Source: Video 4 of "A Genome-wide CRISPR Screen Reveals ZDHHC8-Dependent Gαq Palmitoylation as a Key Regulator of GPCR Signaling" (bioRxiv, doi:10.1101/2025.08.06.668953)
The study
The authors use cultured Drosophila S2R+ cells that stably express the adipokinetic hormone receptor (AkhR), a receptor that couples to Gαq. They stimulate it with synthetic AKH peptide and carry out a genome-wide CRISPR knockout screen for genes that act in the pathway.

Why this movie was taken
It is part of the first description of how AkhR-expressing cells behave with and without ligand, before any gene is knocked out. Living cells were stained with a cell-permeant F-actin probe (CellMask type; taken to be the green signal here) and filmed on a spinning-disk confocal microscope. The text cites Video 4 as the AKH-treated movie (methods: 10 µg/mL), with a DMSO-treated movie as control. The paper's video numbering is inconsistent, however, so it is not certain that this file is the AKH movie rather than the DMSO control. Single panel, 10 frames. Frame interval, time of ligand addition and scale are not given.

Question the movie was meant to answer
Does the F-actin of AkhR-expressing cells change during the recording, and if so, how and where?

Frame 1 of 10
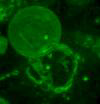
These S2R+ cells, a macrophage-like Drosophila line, carry the adipokinetic hormone receptor AkhR. In Gαq pathways generally, a ligand-bound receptor activates Gαq, which switches on phospholipase Cβ. That enzyme splits PIP2 into IP3, which releases stored calcium, and diacylglycerol, which recruits PKC. Gαq can also activate Rho through Trio-type exchange factors. Calcium, Rho and PIP2 all control the actomyosin cortex that holds the membrane in shape, so the F-actin probe may show a downstream result of receptor signalling.

The cells are already far from the flat, ruffled form usual for S2R+. One large sphere has an even, diffuse signal and only a faint rim, so it appears to lack a dense cortex; it is probably a swollen, rounded cell or a giant bleb pushed out by the cell beside it. That neighbour concentrates F-actin in thick, uneven arcs around a large space poor in F-actin, with a smaller arc-bounded pocket alongside. The spaces could be vacuoles, macropinocytic compartments or simply cytoplasm inside a cortex; actin alone cannot separate these. Small puncta may be actin patches or debris. Because the timing of ligand addition and the treatment itself are uncertain, this state cannot yet be attributed to AKH.

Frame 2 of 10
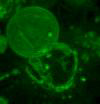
The actin-rich cell is remodelling its cortex locally while keeping its overall form. On the side away from the sphere, the outward knob and uneven arc of the first frame have given way to a smoother, more continuous F-actin band, while the thick arc at the base and the small side pocket persist. Filament assembly, or myosin pulling existing filaments into line, could produce this; a small focal shift could too, so one interval does not establish net actin gain.

The sphere drifts slightly but keeps its diameter and faint rim. In blebs generally, retraction follows assembly of a contractile actomyosin cortex, and no such build-up or retraction shows here. A bright punctum shifts relative to the sphere, whereas a faint oblique strand stays nearly in place. The punctum is probably mobile in fluid contents, or on the surface; the strand may be a bundle or membrane fold. Nothing yet ties these changes to AKH.

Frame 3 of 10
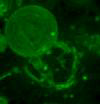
The actin-rich cell keeps rearranging its cortex without tightening it. The basal F-actin arc shifts toward the sphere, but the arc facing the sphere moves the same way by the same amount, so the ring keeps its height. Puncta and neighbouring cells make part of the same shift, so the rest is the cell rocking or changing height in the focal plane, and myosin need not be shortening the ring. The flank is patchy and slightly wavy again, so the smooth band in the last note was transient and not the start of lasting reinforcement. Faint actin-positive strands persist inside the actin-poor space, which may therefore be crossed by cytoplasm or membrane folds.

The sphere again shifts without changing diameter and builds no thicker cortex, so it is neither swelling nor retracting measurably. Its punctum moves further toward the rim and the oblique strand fades, fitting mobile contents or a changed optical section. These small changes still do not identify an AKH response.

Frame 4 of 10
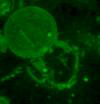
The actin-rich cell only rides along with the field in this interval: its base, flank and side pocket, the neighbouring cells and outlying puncta all shift the same way by similar amounts, so the ring neither moves on its own nor contracts. The sphere alone shifts the other way, by about 5% of its diameter relative to the rest, which suggests a loosely held body that can rock against the cell. F-actin stays concentrated at the base, while the flank is more even again, which fits ordinary fluctuation of the cortex without net assembly. Inside the actin-poor space a thin strand now looks more continuous, which supports cytoplasm or membrane folds crossing it.

The sphere keeps its diameter and faint rim, so it is still not recruiting a retraction cortex. Its punctum moves back inward, so it is wandering, not travelling to the rim. The oblique strand reappears, so its earlier fading was probably optical and it is a stable fold or bundle. No directional change yet suggests a response to AKH.

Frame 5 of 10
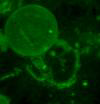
The actin-rich cell keeps its cortex while its interior rearranges. A punctum that sat against the wall beneath the sphere now lies inside the actin-poor space, having moved opposite to the sphere and neighbouring cells, which share a small common shift, so drift does not explain it. It could be an actin-coated vesicle or patch carried in fluid or loose cytoplasm, or a different structure coming into focus. The strand crossing the space has broken into faint fragments, which weakens the last note's idea of a continuous bridge: it is either short-lived or tilted through the focal plane.

The flank carries a small mid-length thickening, but F-actin stays densest at the base, so the cortex is shuffling filaments without clear net assembly. The sphere keeps its diameter and thin rim. Its punctum, which wandered in earlier intervals, now travels with it and keeps its place relative to the edge, so it may be only loosely mobile. The oblique strand shifts too little to show whether it follows the sphere or the field. No sustained cortical response has appeared by mid-recording.

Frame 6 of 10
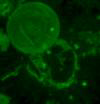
The sphere shifts as one body against a nearly stationary neighbour, as if loosely tethered. It moves by about 6% of its width away from the actin-rich cell's base, which keeps its distance from the neighbours, so field drift cannot explain it. Its diameter and faint rim are unchanged, again showing no swelling and no build-up of a retraction cortex. Its punctum travels with it for a second interval, so the punctum may be held loosely at the surface or in viscous contents. The oblique strand also moves broadly with the sphere, which favours attachment to it, and looks more continuous.

In the actin-rich cell, the inner punctum is back at the wall beneath the sphere, which fits wandering better than directed transport, if it is the same structure. The cortex is slightly dimmer all round, at the base, the flank and the arc facing the sphere, while the sphere's interior is not, so filament-rich regions lose signal first; net filament loss, bleaching of bound probe or focus could each do this. The ring shifts slightly as a whole, so the thinner flank does not mean contraction. No AKH-like response is evident.

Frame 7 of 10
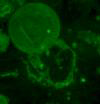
The actin-rich cell redistributes F-actin along its cortex while shifting slightly as a body. Its far flank moves toward the side pocket, but the wall facing the pocket and several puncta outside the cell move the same way by similar amounts, so the ring is not clearly contracting. The sphere moves the opposite way, by about 6% of its diameter relative to the ring, again as a loosely held body. F-actin is now broader where the flank meets the base, and the flank's small knob has become a faint spot just outside a smoother wall. Local assembly, filament flow or a tilted focal section could each explain this. Inside the actin-poor space the strand hanging from the sphere-facing arc now shows as a distinct curve, probably a membrane fold or cytoplasmic strand.

Away from this cell, a thin actin-positive process swings to a flatter angle, so it is flexible, perhaps a filopodium or retraction fibre.

The sphere appears a few percent narrower, within the earlier wobble, and its rim stays thin. Its punctum moves inward while the oblique strand stays put, restoring the case for a mobile punctum. No sustained AKH-like response is visible.

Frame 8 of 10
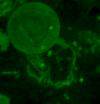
The actin-rich cell loosens last interval's broad F-actin accumulation where flank meets base. That corner is now more diffuse, and the basal arc looks partly split around a small actin-poor gap, so the dense accumulation was transient. Filament turnover or bundles separating could do this, as could a different optical section. The flank is gently wavy but holds its position, so the ring is not contracting. The curved strand inside the space is still there, fainter but joined to the arc facing the sphere, which favours a real fold or cytoplasmic bridge over a passing focal effect.

The sphere regains the few percent of width it seemed to lose, so it did not shrink. Its edge now forms a clear, smooth boundary where it meets the neighbour, which favours a separate rounded body or overlapping bleb, though a hidden neck remains possible. Its punctum moves back outward while the fainter oblique strand stays put. The thin process flattens further. F-actin still shows local fluctuation, with no sustained AKH-like response.

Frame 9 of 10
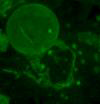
The actin-rich cell reorganises the cortex around its side pocket, the clearest local change in several intervals. The pocket's outer F-actin arc loses its upturned end and now lies as a flatter, open line, while its inner wall breaks into patchy strands. The pocket wall may have opened or collapsed as filaments unbundled, or tilted out of the optical section; one frame cannot decide. The thin process tilts again and its inner end nearly lines up with the flattened arc, so it may belong to this cell.

The ring and the sphere shift together, in the same direction and by the same small amount, so their spacing holds and the ring neither expands nor contracts. This shared step fits two bodies in contact, whether or not they are joined. F-actin again thickens where flank meets base and the basal gap narrows, a reversible pattern.

The sphere keeps its width and thin rim. Its edge blurs into the neighbour's cortex, so the clear boundary in the last note is weak evidence for separate bodies. Its punctum nearly keeps its place on the sphere. No cell-wide AKH-like response appears.

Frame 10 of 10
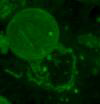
The actin-rich cell restores its side pocket, so the last note's possible collapse was reversible. The outer F-actin arc turns up toward the sphere again, and a faint curved strand lies inside it, fitting a flexible cortex or fold that moved or tilted back into the optical section. The thin process now tilts away and ends in a small hook clear of the arc, weakening the case that it belongs to this cell.

F-actin thins again where flank meets base, while a bright spot sits at the flank's upper corner, either new local accumulation or an outside punctum now overlapping the cortex. The cell, its neighbours and most puncta share a shift; the sphere moves further, toward the base, with its diameter and thin rim unchanged.

Over the recording, local F-actin fluctuation sits on a gradual decline: the cell's cortex is now about a third dimmer than at the start on every side, while the sphere's interior has lost about a sixth. Net filament loss, or bleaching of bound probe, could cause this. There is no net contraction, cortical build-up or retraction of the sphere. If AKH rounded or swelled these cells, it did so before filming began; this movie alone cannot show that.

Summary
These S2R+ cells carry AkhR. Gαq generally reaches the actomyosin cortex through phospholipase Cβ, calcium, PIP2 and Rho; in C. elegans it uses both phospholipase Cβ and a Trio-Rho branch [PMC3280986]. No clock or interval is given, so times are frame numbers. In frame 1 a large sphere with diffuse probe and a thin rim already abuts a cell whose F-actin forms thick arcs around an actin-poor space and a side pocket.

Through frame 10 the sphere keeps its diameter to within about 3% and builds no thick cortex, but rocks against its neighbour by about 6% of its width (frames 5–7). The neighbour keeps its outline and shuffles F-actin: its flank is knobbed in frame 1 and patchy in 3, and its pocket wall flattens in 9 and recovers in 10. Its cortex dims gradually by about a third, at the base and flank as much as facing the sphere. Another actin-rich cell loses about a quarter, the sphere's interior about a sixth, and a diffuse cell beside the sphere almost nothing.

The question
The movie answers partly. F-actin rearranges locally and reversibly, and filament-rich cortex fades all round without contraction, new blebs or cell-wide assembly. The fading could be net filament loss or bleaching of bound probe: in the companion actin movie (Supplementary Video 5) a stationary particle also loses more than a quarter of its signal.

That companion shows what a strong response looks like. Its cells start with many long actin-rich processes, lose most of them between frames 2 and 3 as their outlines shrink, and then ruffle and rearrange their inner actin rings. Nothing comparable happens here. The brightfield pair has the same order, with quiet cells in Video 2 and vigorously reshaping cells in Video 3, so this file is probably the DMSO control and Video 5 the AKH movie. That is an inference from behaviour, because no label confirms it; and this field has no spread, process-rich cell that could have shown the same loss. The changes here should not be credited to AKH.

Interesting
1. The sphere keeps its diameter for ten frames with diffuse probe and little cortex. Ordinary blebs stop growing in 10–30 s and retract over 1–2 min once a cortex reforms [PMC4632591]; without a frame interval this one cannot be called stalled. It may be a giant bleb, an osmotically swollen cell or a dying one. Constancy is certain; identity is not. Test with propidium iodide, a membrane marker, z-stacks and an osmolarity shift.

2. Filament-rich cortex dims more than diffuse signal, in two cells and on all sides of the ring. This argues against disassembly confined to the contact with the sphere and for a general cause: slow filament loss, light damage, or bleaching of bound probe that exchanges slowly. Confidence in the decline is high, in its cause low. Test with fixed phalloidin at matched times, a second actin reporter and a lower light dose.

3. A thin actin-positive process swings from one tilt (frames 1–6) through flat (8) to the opposite tilt (10), and both ends are visible in 10. It may be a detached retraction fibre or filopodium, perhaps left by a cell that rounded before filming. The swing is clear; detachment is a guess. Test by filming from before ligand addition with a membrane label.

